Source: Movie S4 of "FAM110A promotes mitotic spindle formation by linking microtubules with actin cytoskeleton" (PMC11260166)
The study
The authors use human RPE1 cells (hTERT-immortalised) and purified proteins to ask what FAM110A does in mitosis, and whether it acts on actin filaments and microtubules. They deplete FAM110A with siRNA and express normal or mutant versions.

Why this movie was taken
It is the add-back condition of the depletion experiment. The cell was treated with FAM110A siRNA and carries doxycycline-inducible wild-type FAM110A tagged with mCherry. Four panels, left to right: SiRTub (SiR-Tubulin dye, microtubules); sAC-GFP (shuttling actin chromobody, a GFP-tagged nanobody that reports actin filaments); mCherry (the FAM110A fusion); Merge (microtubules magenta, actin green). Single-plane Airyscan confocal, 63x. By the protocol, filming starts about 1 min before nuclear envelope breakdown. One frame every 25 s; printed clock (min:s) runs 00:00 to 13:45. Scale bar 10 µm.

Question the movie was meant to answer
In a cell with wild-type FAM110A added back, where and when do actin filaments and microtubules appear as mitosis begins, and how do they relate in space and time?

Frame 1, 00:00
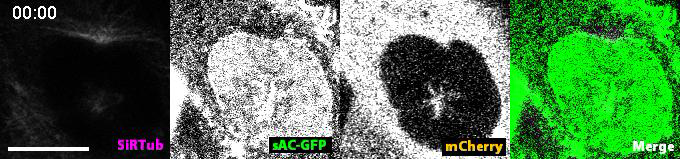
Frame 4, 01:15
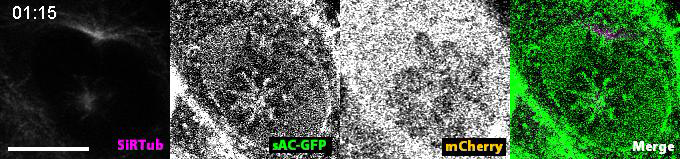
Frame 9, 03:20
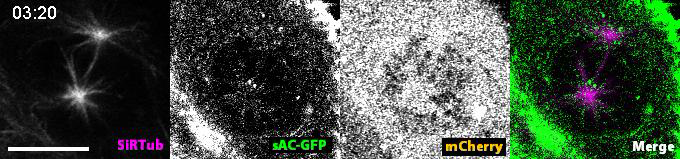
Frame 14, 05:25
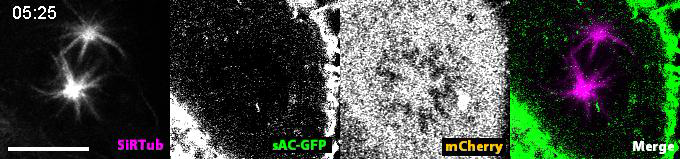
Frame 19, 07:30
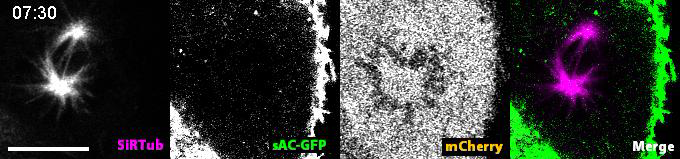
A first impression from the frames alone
A FAM110A-rich body gains an actin patch, then loses it before the body fades. Frames: a compact FAM110A body is visible from 02:30, before the chromobody patch (faint at 03:20, clear 03:45–05:00). Actin is mostly gone at 05:25 while FAM110A remains bright, then shrinks. The actin patch looks irregular or ring-like at some times. Inference: FAM110A may accumulate first on a membrane body or condensate that then briefly recruits actin; an overexpression aggregate or degradative organelle is the plain alternative.

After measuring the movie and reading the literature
Actin briefly covers one FAM110A-bright body
In one dividing cell making tagged FAM110A, one blob about 1.7 micrometres wide carried an actin patch for about two and a half minutes and then lost it before fading; what the blob is, and whether FAM110A draws in the actin, is untested.

This is one event, on one body, in one cell. What makes it happen is untested: no organelle marker, inert mCherry control, endogenous tag or z-stack exists here.

What is seen: a compact mCherry-FAM110A body about 1.7 um wide sits just beyond the chromosomes and moves smoothly with the cell, so it is not noise. The actin reporter is above background on it from 02:55, peaks at 03:45-04:10 at 10-11 standard deviations over random cytoplasm, dims at 05:25 and is lost by 05:50. mCherry outlasts it by one or two frames.

What must be corrected: FAM110A arriving first is not established, because the actin-rich nuclear rim crosses the body early and mCherry is saturated. The patch is filled, not ring-like. Actin leaving first is better supported, but a focus shift in a rounding cell could remove a thin coat. The body is also faintly bright in SiR-tubulin, which fits a lysosome-like or aggregate body as well as anything specific to FAM110A.

Does FAM110A draw in the actin? It cannot be told. Of two mCherry bodies in this cell, one has a clear patch and one only weak actin. Of five mCherry-free cells viewed, one (sm08) has an actin ring of like width at a like time, well above random sites, and one (FAM110A-depleted, sm01) has a small recurrent actin clump. These show that actin coats or clumps can occur without the tagged protein. They are imperfect matches: the sm08 ring is hollow, touches nuclear-rim actin, has its SiR spot off centre in two of three frames, is ordinary one frame earlier, and that cell has its own FAM110A. The sm01 clump is unmarked. The mutant movie has no coherent body, but it is one cell with unresolved edge peaks.

The source text read and Figs 3, 4 and S3 do not mark or discuss the body. Figs 1, 2, 5, S1, S2 and S4 were not opened as images. The nearest known work I opened describes a transient actin shell of this size on endosomes carrying IQGAP1 (PMC5483015); actin clouds on metaphase mitochondria are also known (PMC11076292). What is left as new is only that one FAM110A-marked body in mitosis behaves in a similar way.

Verdict: a real but single event, most likely organelle actin or a tag-driven body; low interest until controls exist.

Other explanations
1) FAM110A recruits or bundles actin on the body (15%). For: coincidence in one body; purified FAM110A binds and bundles F-actin (Fig. 3). Against: actin leaves while mCherry stays bright (frames 14-16); the second mCherry body has weak actin. Not excluded by any other movie. 
2) Focus or z movement sets the timing (15%). For: one plane, rounding cell; cytoplasmic chromobody falls 31 to 6 over frames 7-17; actin clump and mCherry spot appear nearby in frames 21-25, perhaps the same body returning. Against: mCherry area is greatest (126 px) in frame 14 as actin dims. A thin coat lost by z shift cannot be excluded.
3) Fluorescent aggregate, autofluorescent body or trapped chromobody, with no filaments (20%). For: filled signal, and faint signal in SiR-tubulin too, so bright in three channels. Against simple bleed-through or autofluorescence: GFP falls to background by frame 15-16 while mCherry stays high and the SiR centre stays at 9-10. Trapping is not excluded.
Noise: rejected.

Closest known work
Nearest, opened in passages: PMC5483015. Same: dynamic actin shell about 1.2-2 um wide on an endosomal body carrying an actin-binding scaffold, appearing and disappearing in movies. Differs: IQGAP1, basal cortex of epithelial cells, hollow shell. Left as new: one FAM110A-marked body in one mitotic cell, and actin leaving first.
PMC11076292, opened in passages: metaphase mitochondria in F-actin clouds with comet tails. Differs: mitochondria, no FAM110A.
Openings only: PMC5056443, actin cycling on mitochondria; PMC8654373, actin density on endosomes; PMC3931630, mCherry released from a lysosomal fusion; PMC6520610, centrosomal actin in mitosis. The FAM110A actin search returned no organelle report.

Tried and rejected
Noise: rejected by track and random sites. Ring in the main movie: rejected by radial profiles. Pixel correlation of mCherry and GFP (0.27-0.65) is uninformative, since it stays 0.49-0.58 in frames 15-16 after actin is lost. SiR random-site test: insensitive, replaced by radial profile. Track in frames 17-20 not trusted; G z there is 0.8-2.4. A high-pass search was caught by labels and recovered the main body only in frame 13, so it was discarded; the masked search recovers it in frames 7-16 and gives no coherent interior track in sm05, but peaks at its left edge and near (80,121) persist. Return of the body in frames 21-25 unproved.

